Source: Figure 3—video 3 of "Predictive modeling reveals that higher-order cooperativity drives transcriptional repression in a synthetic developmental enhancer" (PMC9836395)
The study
The authors put binding sites for the repressor Runt into the Bicoid-activated hunchback P2 minimal enhancer, varying their number and position. They film transcription in living early Drosophila melanogaster embryos and compare it with thermodynamic models.

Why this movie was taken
It is an example of the raw transcription data. The embryo carries the [001] reporter (one Runt site, the position closest to the promoter), with Runt protein present. The reporter RNA contains 24 MS2 loops, which are bound by MCP-eGFP; a bright spot marks a site of active transcription, and its intensity is proportional to the number of RNA polymerases actively transcribing. The embryo also carries His2Av-mRFP to label nuclei. The frames are a single grey panel, probably the MCP-eGFP channel only (not stated). Confocal, nuclear cycles 13 and 14; the wide field runs along the anterior-posterior axis, but which end is anterior is not labelled. Printed clock 0 to 58 min; scale bar 20 µm.

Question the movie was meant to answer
Where and when is this reporter transcribed during nuclear cycles 13 and 14?

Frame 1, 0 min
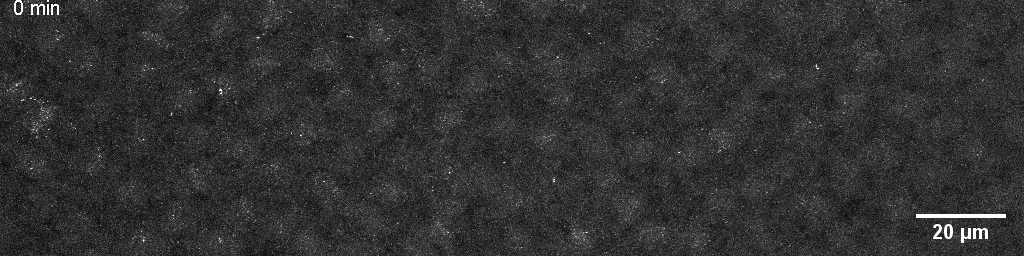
The system is the syncytial blastoderm of a fly embryo, a single layer of nuclei sharing one cytoplasm and dividing almost in step. Maternal Bicoid, graded from high at the anterior, enters these nuclei, binds the hunchback P2 enhancer and helps recruit RNA polymerase II to the promoter. This enhancer also carries one Runt site next to the promoter, so Runt can oppose that activation where both proteins are present. As polymerases transcribe the reporter, MCP-eGFP binds the MS2 loops on their nascent RNA, and an active locus becomes a spot whose intensity follows the number of polymerases on the gene. Mitosis normally aborts transcription, so each cycle must restart it from zero. The movie therefore asks which nuclei switch on, when, and how strongly.

At present the reporter is largely silent. MCP-eGFP forms only faint, soft-edged patches several micrometres wide, probably nuclei or the regions around dividing chromosomes, and few contain a convincing spot. The scattered specks, somewhat more frequent toward one end, are too small and irregular to count as active loci with confidence. This would fit the embryo leaving mitosis 12 or just entering cycle 13, before polymerases have loaded, but without the histone channel I cannot confirm the phase.

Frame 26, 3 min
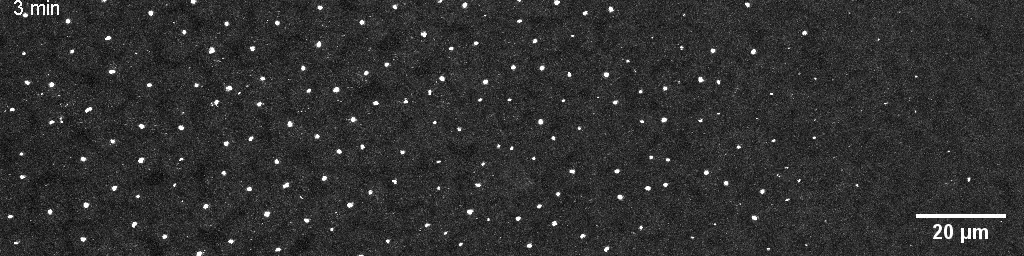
The embryo has restarted the reporter almost in step. The diffuse MCP-eGFP patches faded within the first minute, a few weak spots appeared between about 1 and 2 min, and by 3 min many nuclei carry one compact, bright spot. This supports exit from mitosis 12 into cycle 13. The brightening at each locus fits successive polymerases loading faster than they finish, so nascent RNAs accumulate along the gene.

Activation is graded along the axis: early spots are concentrated toward one end, then active nuclei extend across roughly three quarters of the field, leaving the far end with only sparse, weak spots. The spot-rich end is therefore probably anterior, where more Bicoid would make promoter activation faster and likelier. Neighbouring spots still differ in brightness, suggesting variable start times or loading. Runt's contribution cannot be separated here without an embryo lacking Runt for comparison, but one Runt site clearly does not prevent activation.

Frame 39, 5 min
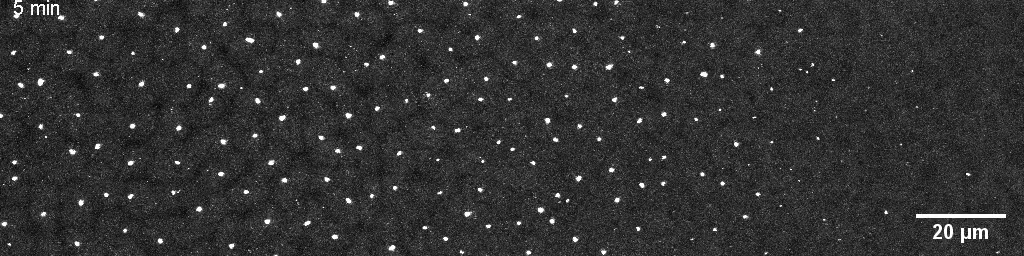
The embryo has passed from switching on to sustained transcription. Most loci that were bright at 3 min can be followed to 5 min, still compact and bright, and few new ones join them. Polymerase loading is therefore being maintained; a locus that had stopped initiating would dim as its polymerases ran off, which would take roughly 3 to 4 min if this reporter resembles the related hunchback P2 reporter (5.2 kb at 1.54 kb/min, PMC7738189). Loading and termination may be nearing balance, although many spots look saturated, so further increases could be hidden.

The active domain has not spread appreciably. Past its edge, several weak loci persist throughout, including one near the probable posterior end, among small intermittent specks. A few posterior nuclei therefore do activate the promoter, but with few polymerases. This argues against the edge simply reflecting a one- or two-minute delay in activation. More likely, low Bicoid there makes activation both improbable and weak, perhaps with help from Runt. Some loci briefly look double or elongated, possibly replicated sister copies of the reporter, but I cannot confirm this.

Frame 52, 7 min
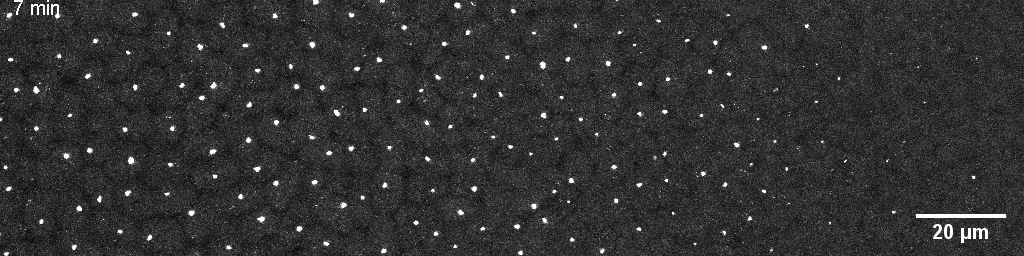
The embryo is holding a steady transcriptional state in mid-cycle rather than recruiting many new nuclei. In the anterior half nearly every bright locus at 5 min is still bright at 7 min. A few shrink briefly or change outline, but none clearly switches off, so polymerases are probably still loading about as fast as they finish. Neighbouring loci drift together by about 1 to 2 µm, outward from mid-field, as expected for nuclei carried by a slowly moving cortex.

Beyond the edge, at least four weak loci, including the one near the probable posterior end, stay in place throughout, and another appears around 6 min and persists. The boundary seems to reflect falls in both the fraction of active nuclei and their output, consistent with declining Bicoid. Runt might lower either, but this embryo alone cannot show that.

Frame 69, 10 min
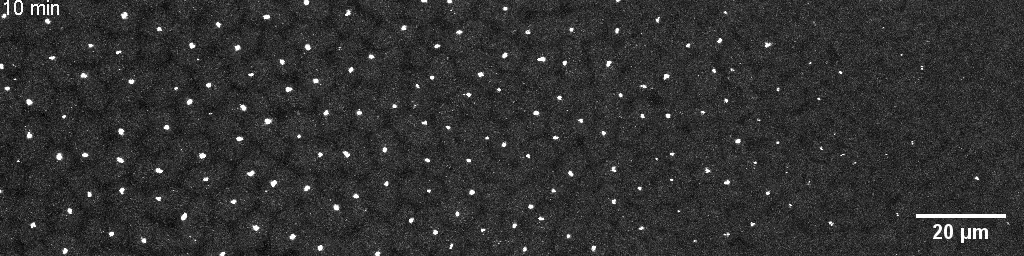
The embryo is still transcribing at its cycle-13 plateau, with only a trickle of late activation. Almost every bright locus in the anterior half can be followed from 7 to 10 min, so these promoters are probably still recruiting polymerases. There is no coordinated dimming, so the nuclei have probably not begun the shutdown expected at mitosis 13.

A few nuclei do join late. One anterior locus goes from barely detectable at 7 min to a small spot from about 8 min, and a similar weak locus appears well beyond the active edge at about 8 min and stays. The anterior latecomer stays much dimmer than its neighbours, suggesting that start time and loading rate vary even where Bicoid should be plentiful. The weak locus near the probable posterior end dims at 8 min and recovers, consistent with uneven loading, though a small focus shift could do the same.

The edge barely moves, which strengthens the case that low Bicoid, perhaps with Runt, limits activation there rather than just delaying it.

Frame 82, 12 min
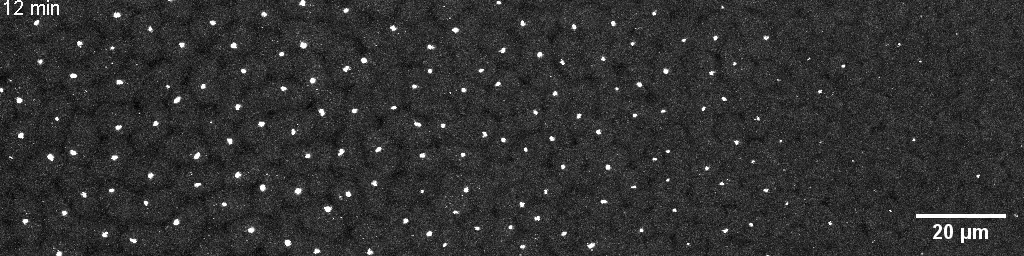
The embryo is still in its cycle-13 plateau: nearly every bright anterior locus at 10 min can be followed to 12 min, and no group of nuclei switches on or off. For a gene this short, spots lasting this long mean new polymerases must keep loading. Individual loci flicker; one mid-anterior locus shrinks while its neighbours hold steady, so this is probably local variation in loading or focus.

Near the posterior margin, several already weak loci look a little smaller, including the isolated one near the probable posterior end. With so few polymerases per gene, this could be ordinary fluctuation; I would not call it early mitotic shutdown or growing repression by Runt.

Anterior loci shift about 1.5 to 3 µm anteriorly, while those beyond the edge barely move. The cortex is probably carrying nuclei unevenly, so the boundary still does not advance by recruiting new nuclei.

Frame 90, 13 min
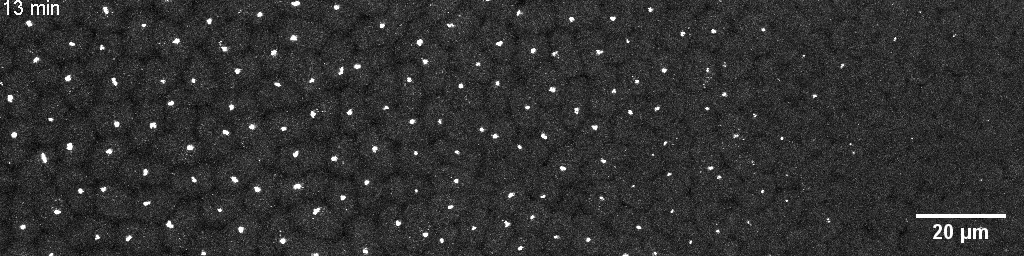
Across the anterior half, the embryo keeps its cycle-13 plateau: almost every bright locus at 12 min can be followed to 13 min. Outlines flicker and some spots briefly lengthen, but no neighbourhood switches off, so most of these promoters are probably still loading polymerases.

The posterior margin looks weaker. A few edge loci that were compact at 12 min have broken into faint specks, the isolated locus near the probable posterior end has almost faded, and another weak locus beyond the edge is no longer evident. Some neighbours persist, so this is not a collective shutdown. Because the decline begun by 12 min continues, falling initiation where Bicoid is scarce becomes more plausible than chance flicker. Loci with few polymerases would cross the detection limit first, while saturation could hide a similar loss anteriorly. Early pre-mitotic shutdown, Runt or a focus shift could all contribute.

Anterior loci move another 1 to 1.5 µm anteriorly while the edge moves less, so the cortex still carries nuclei unevenly.

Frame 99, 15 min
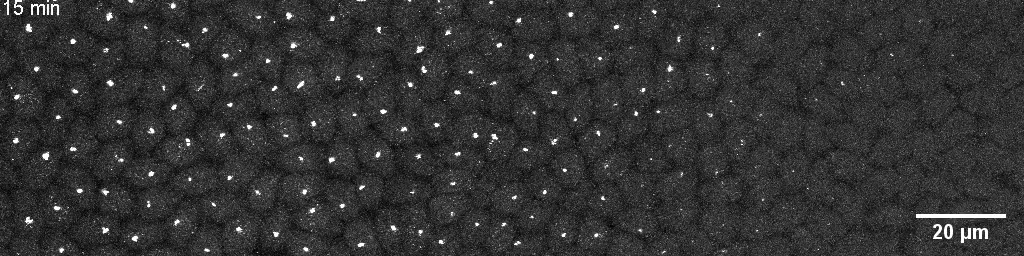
The embryo's transcriptional plateau is starting to weaken, from the posterior margin inward. Some edge loci break into clusters of specks within one nuclear territory by 14 min while others hold as small spots, and most of them become barely detectable between 14 and 15 min. The domain's clear limit retreats by roughly 10 to 20 µm, though a few edge loci persist. Nuclear territories there show sharper outlines than before, so focus loss alone is a poor explanation. This strengthens the earlier reading of falling initiation at the margin, and the clusters suggest that nascent RNAs may also be leaving the gene.

In the anterior half most loci remain active, but several shrink or break into small clumps, including a neighbouring pair and a third locus in mid-anterior nuclei. Polymerases finishing without replacement would produce this. I suspect the approach of mitosis 13, with weaker loci crossing the detection limit first, but no chromosome condensation is visible in this channel. Increasing Runt repression or less Bicoid could contribute. The clumps might be separated sister copies.

The anterior drift of the nuclei has stopped, so cortical movement cannot explain the retreat.

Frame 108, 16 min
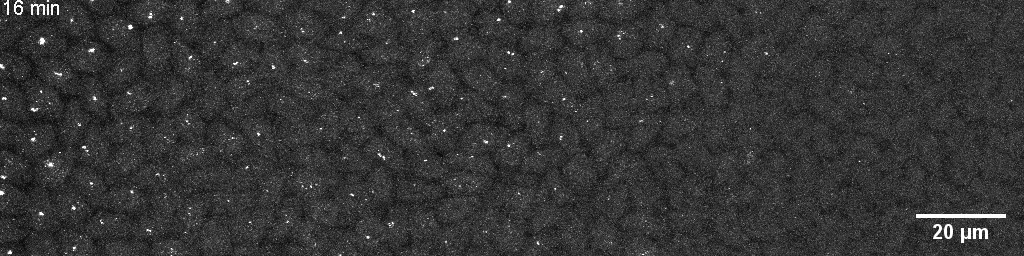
The embryo is now shutting the reporter down across the whole active domain, not just at its margin. Between 15 and 16 min most mid-domain loci shrink to faint specks or disappear, and only nuclei near the anterior end keep several bright spots, themselves smaller than before. This speed and near-synchrony support the approach of mitosis 13 over gradual Runt repression or Bicoid decline. Initiation has probably stopped, letting polymerases finish without replacement. Such a fast loss could also include nascent transcripts being aborted as chromosomes condense, though condensation remains unseen.

The most anterior loci may last longest because they carried more polymerases, or because mitosis arrives there later. Several break into pairs or short chains before fading, consistent with separating sister copies or chromatin being reshaped, but unproven.

Anterior nuclei now shift about 1 to 3 µm posteriorly, reversing their earlier drift. Such movement could alter focus, but it cannot easily explain dimming over so much of the field.

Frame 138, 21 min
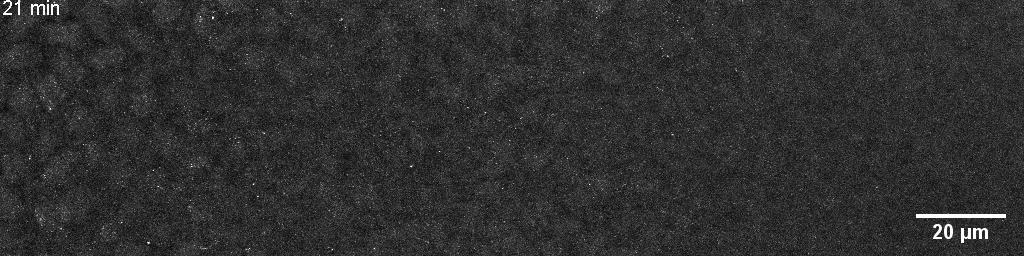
The embryo has completed its cycle-13 shutdown and is probably passing through mitosis 13. The last bright anterior loci break into clusters of tiny specks by 17 min and are essentially gone by 18 min. Several clusters spread within a single nuclear territory, which fits nascent RNAs being released with their MCP-eGFP as well as polymerases running off. That makes release a better explanation for the late fragments than sister separation alone, though neither is proven.

From about 17 to 19 min the MCP-eGFP territories look oval or elongated, possibly regions around spindles. By 20 min they are softer and have faded posteriorly, and by 21 min they remain clear only anteriorly. These patches resemble those at time zero, which faded just before spots appeared, so mitotic exit may be sweeping anteriorly. A later anterior mitosis would help explain why those loci lasted longest, alongside higher polymerase loading. Uneven focus could contribute to the sweep. No locus has convincingly restarted; the scattered specks are too small.

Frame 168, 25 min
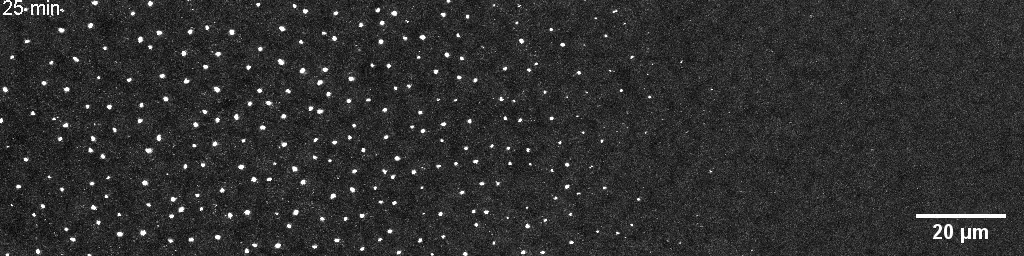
The embryo has left mitosis 13 and restarted the reporter in cycle 14. The first few weak loci light up in mid-anterior nuclei at about 22 min, while the most anterior MCP-eGFP patches are still fading; these are gone by about 23 min. Loci then spread in both directions and brighten quickly, and by 25 min compact spots cover roughly the anterior 60% of the field. Each locus is probably filling with polymerases.

The most anterior nuclei, presumably richest in Bicoid, do not start first. Their patches lingered longest, which supports the anteriorly moving mitotic exit suggested earlier. Posterior nuclei lost their patches sooner yet start later or stay silent, so the first responders probably combine early exit with ample Bicoid.

Active loci are packed about twice as closely as in cycle 13, as expected after nuclear doubling. Toward the posterior edge they become smaller and sparser, and the far end is almost silent. This edge lies about 40 µm anterior to the cycle-13 limit, but late starters could still extend it. Lower Bicoid or more Runt could contribute, and this embryo alone cannot separate them.

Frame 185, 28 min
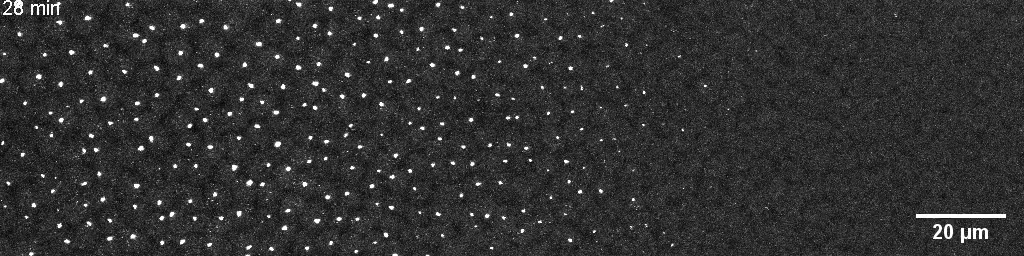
The embryo has moved from switching on to sustained cycle-14 transcription. Most loci bright at 25 min can be followed to 28 min without coordinated brightening or dimming, so their promoters are probably still recruiting polymerases about as fast as they finish, although saturation could hide further increases. Neighbours vary independently: among the most anterior nuclei, two dim loci strengthen while others shrink, as uneven loading or small focus changes would produce.

At the posterior margin, a few weak loci grow clearer, and one beyond it persists from about 26 min, but the domain scarcely advances. The late starters I allowed for are therefore strengthening the edge rather than extending it, and the limit remains anterior to that of cycle 13. Low Bicoid probably makes activation unlikely there; Runt may contribute, but its effect cannot be isolated here.

The most anterior nuclei drift about 2 µm anteriorly while those near mid-field barely move, suggesting uneven cortical movement again.

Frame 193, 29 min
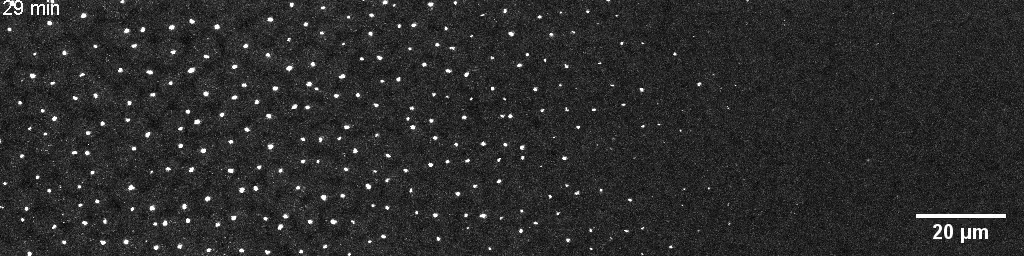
The embryo is still in sustained cycle-14 transcription, with no wave of activation or shutdown over this interval. Nearly every bright anterior locus at 28 min can be followed to 29 min, so these promoters are probably still loading polymerases. A couple of weaker loci near the anterior end shrink while adjacent ones stay bright, which argues against a shared fall in activator and fits uneven loading or slight focus changes.

At the posterior margin, several weak loci strengthen together by about a fifth, and the weak locus beyond the edge noted earlier persists. Late-starting promoters near the limit are therefore probably still filling with polymerases. The diffuse MCP-eGFP background there drops at the same moment, so part of this gain could be an imaging change. A few faint specks further out appear only at 29 min, too briefly to count as new activation. The edge holds, still consistent with too little Bicoid beyond it, with Runt's share unresolved.

Anterior drift of about 1 to 2 µm now also carries mid-field nuclei and some near the edge. The cortical movement has become more widespread, without changing which nuclei transcribe.

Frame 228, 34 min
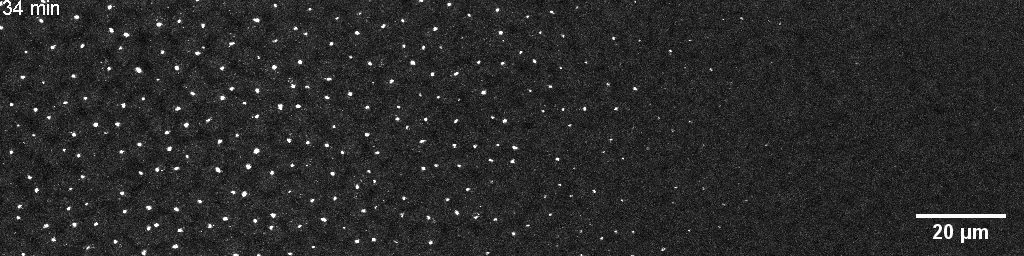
The embryo keeps most active loci on but is probably starting to lower its cycle-14 output. Most loci visible at 29 min can be followed to 34 min, yet summed spot intensity falls by about a fifth, most of it after about 31 min, and not only at the margin. In mid-anterior nuclei several compact loci shrink step by step, while neighbours stay bright. Polymerases finishing faster than new ones load would produce this. At the posterior margin individual promoters diverge: weak loci become more numerous up to about 30 to 31 min and roughly a dozen persist to 34 min, some strengthening, while the clearest outlier fades from about 31 min to near invisibility. The limit is therefore still held, not yet retreating.

The decline is gradual and patchy, unlike the collapse before mitosis 13, and no mitosis is expected this early in cycle 14. Candidates are falling nuclear Bicoid, rising Runt or a promoter becoming less responsive; this embryo cannot separate them. In fixed embryos the endogenous P2 promoter shuts down within minutes of entering cycle 14 although nuclear Bicoid stays abundant (PMC3639989), so a responsiveness change deserves weight, though this reporter lasts longer. Nuclei elongating during early cycle 14 could also shift loci out of focus.

Anterior drift continues, about 2 to 3 µm among anterior nuclei and less near the edge.

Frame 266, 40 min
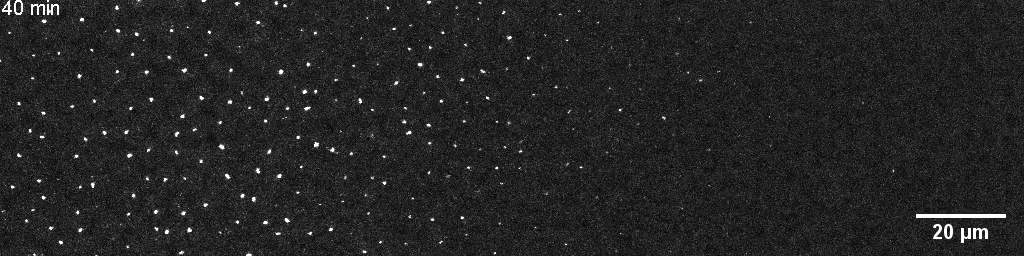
The embryo continues to wind down its cycle-14 output gradually, most strongly at the posterior margin. Compact loci there shrink to specks from about 36 min, and the clear limit retreats roughly 15 to 20 µm, leaving only scattered weak loci beyond. In the anterior half most loci can still be followed to 40 min, but many are smaller, including a mid-anterior group that fades stepwise.

Individual promoters do not all follow this trend. Among those fading loci, one bright locus is maintained, a dim one strengthens briefly, and another appears at about 36 min and persists, weaker by 40 min. Some promoters can therefore still load polymerases, which argues against a global shutdown. Probably initiation is becoming rarer or more intermittent, and low-Bicoid nuclei fall below detection first. Declining Bicoid or rising Runt remain candidates; bleaching or nuclear elongation could add to the dimming.

After about 37 min anterior nuclei shift about 2 µm posteriorly, reversing the earlier drift, so cortical flow does not explain the edge's retreat.

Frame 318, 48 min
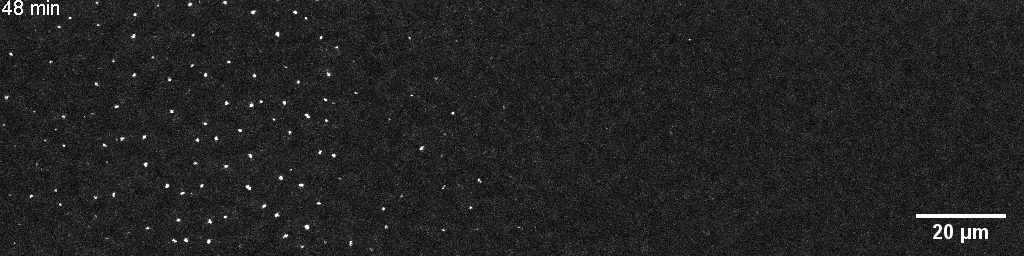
The embryo's cycle-14 wind-down has become a marked contraction of the active domain. Posterior-margin loci weaken first, from about 42 min. Nuclei just anterior to them follow by 46 to 47 min, so by 48 min dense activity ends roughly 35 to 40 µm further anterior than at 40 min, with only a few loci beyond. Meanwhile these nuclei drift posteriorly, by about 4 to 5 µm in the mid-anterior region, so cortical movement cannot explain the retreat; loci really are switching off.

Mid-anterior nuclei hold out longest: many of their loci can be followed throughout, and their typical intensity changes little until about 48 min, so these promoters still load polymerases. The most anterior loci, presumably with more Bicoid, are now smaller and dimmer than these, so Bicoid level alone no longer predicts output.

Runt fits the two sides unequally. In the study's Runt movie, from another embryo, Runt is lowest anteriorly and a stripe of it rises from about 44 to 46 min part-way along the field. Runt could therefore help the posterior retreat, although the embryos are not aligned, but is a poor candidate for the anterior dimming. Another repressor or reduced Bicoid activity near the anterior tip could act there. Nuclear elongation or uneven focus might add to the dimming, but would not readily produce this ordered retreat.

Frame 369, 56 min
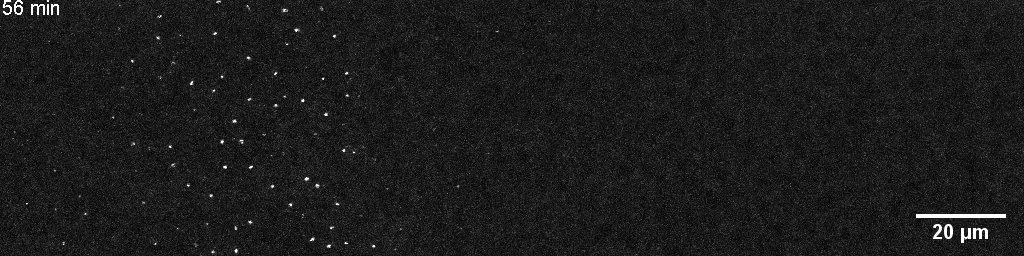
The embryo is now losing reporter transcription from both sides, leaving a band of active mid-anterior nuclei roughly 55 to 60 µm wide. The most anterior loci shrink first to specks, and by 56 min most are undetectable. The few outliers beyond the posterior edge also fade, although the edge of the dense band holds in about the same nuclei. The retreat that began posteriorly at about 36 min has therefore shifted mainly to the anterior side.

Within the band many loci persist, but they are smaller, and several weaken stepwise beside steady neighbours, so some promoters still load polymerases while others probably initiate too rarely.

Nuclei in the band drift about 5 to 6 µm posteriorly, too little to explain the anterior loss. This strengthens the case that activity no longer simply follows Bicoid: in the study's eGFP-Bicoid movie, from another embryo, nuclear Bicoid declines in late cycle 14 but stays highest anteriorly. Runt is unlikely to be the anterior repressor, because in the matching Runt movie the most anterior nuclei carry almost none. Another anterior repressor, perhaps under terminal signalling, or loss of Bicoid's activity there could contribute; these are guesses. Bleaching should not spare a band, but uneven focus or tissue curvature remains possible.

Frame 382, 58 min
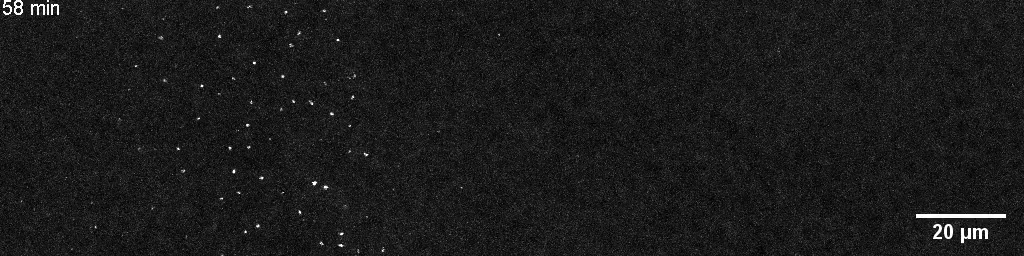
The embryo keeps the narrow mid-anterior band active while output continues to fall slowly. Most loci in the band at 56 min can be followed to 58 min, many slightly smaller, and there is no collective shutdown. The last specks near the anterior end nearly disappear, while the posterior edge still holds in the same nuclei, which drift another 2 µm or so posteriorly.

Individual promoters still change independently. Within the band one compact locus fades stepwise to a faint speck, while a nearby one emerges from background by about 57 min and strengthens. At the posterior edge, one of two neighbouring loci dims as the other brightens. Such opposite changes argue against bleaching alone and fit intermittent initiation, though focus could contribute.

Across both cycles, then, the reporter goes from broad, probably Bicoid-driven anterior transcription to a shrinking band late in cycle 14. One Runt site permits strong activation; whether Runt helps shape this contraction needs the Runt-null comparison.

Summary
In the syncytial blastoderm, maternal Bicoid, graded from the probable anterior end, activates the hunchback P2 enhancer; one promoter-proximal Runt site allows repression. MCP-eGFP bound to nascent RNA reports polymerases on each gene.

The embryo starts almost silent at 0 min, around exit from mitosis 12. Loci light up from 1 to 3 min across roughly three quarters of the field and hold a plateau to about 13 min. Weak posterior loci fade first, then the whole domain shuts down between 15 and 18 min, probably for mitosis 13.

Transcription restarts at about 22 min, in cycle 14. By 25 min loci packed about twice as closely cover roughly the anterior 60%, ending about 40 µm short of the cycle-13 limit. Output falls gradually from about 31 min. The posterior limit retreats from about 36 min, strongly from 42 to 48 min. The most anterior loci then fade too, leaving a weakening mid-anterior band about 55 µm wide at 58 min. Individual loci in it still strengthen or fade independently, so promoters probably fire intermittently.

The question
The movie answers where and when clearly at a qualitative level. In cycle 13 the reporter is transcribed across the anterior three quarters of the field, with sparse, weak loci beyond (10 min). It is off around mitosis (0 and 21 min). In cycle 14 it returns in a more anterior domain, already weakening by 34 min, and narrows to a band by 58 min.

The answer is partial for absolute position and rate: anterior is inferred (the study's eGFP-Bicoid movie, framed alike, fits it), bright spots look saturated, and cycle phase is inferred without the histone channel. Runt's effect is not answered, because a Runt-null embryo and a reporter without Runt sites are needed for comparison.

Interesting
1. Late in cycle 14 the most anterior nuclei go silent while mid-anterior ones persist (48 to 58 min). Activity therefore stops following the expected Bicoid gradient. In the study's other embryos Bicoid stays highest and Runt lowest anteriorly at this stage, so Runt is an unlikely cause there; another anterior repressor or terminal signalling is a guess. Runt could help the posterior retreat, since a Runt stripe rises in its movie at about 44 to 46 min. I am fairly sure of the loss, though focus or curvature might exaggerate it, and unsure of the cause. Test: repeat in torso-mutant and Runt-null embryos, with z-stacks.

2. Before mitosis 13, bright loci break into clusters of specks within single nuclear territories, from the posterior margin at about 14 min to the anterior end at 17 min. Nascent RNAs may be released, or sister copies separated. The break-up is clear, its cause uncertain. Test: image faster with histone (a new image comes only about every 40 s here), and label the reporter DNA.

3. MCP-eGFP patches clear from the posterior first (20 to 23 min), and mid-anterior nuclei restart before the most anterior ones. An anteriorly moving mitotic exit could set start times alongside Bicoid. Confidence is moderate. Test: align each locus to its own nucleus's anaphase using His2Av-mRFP.

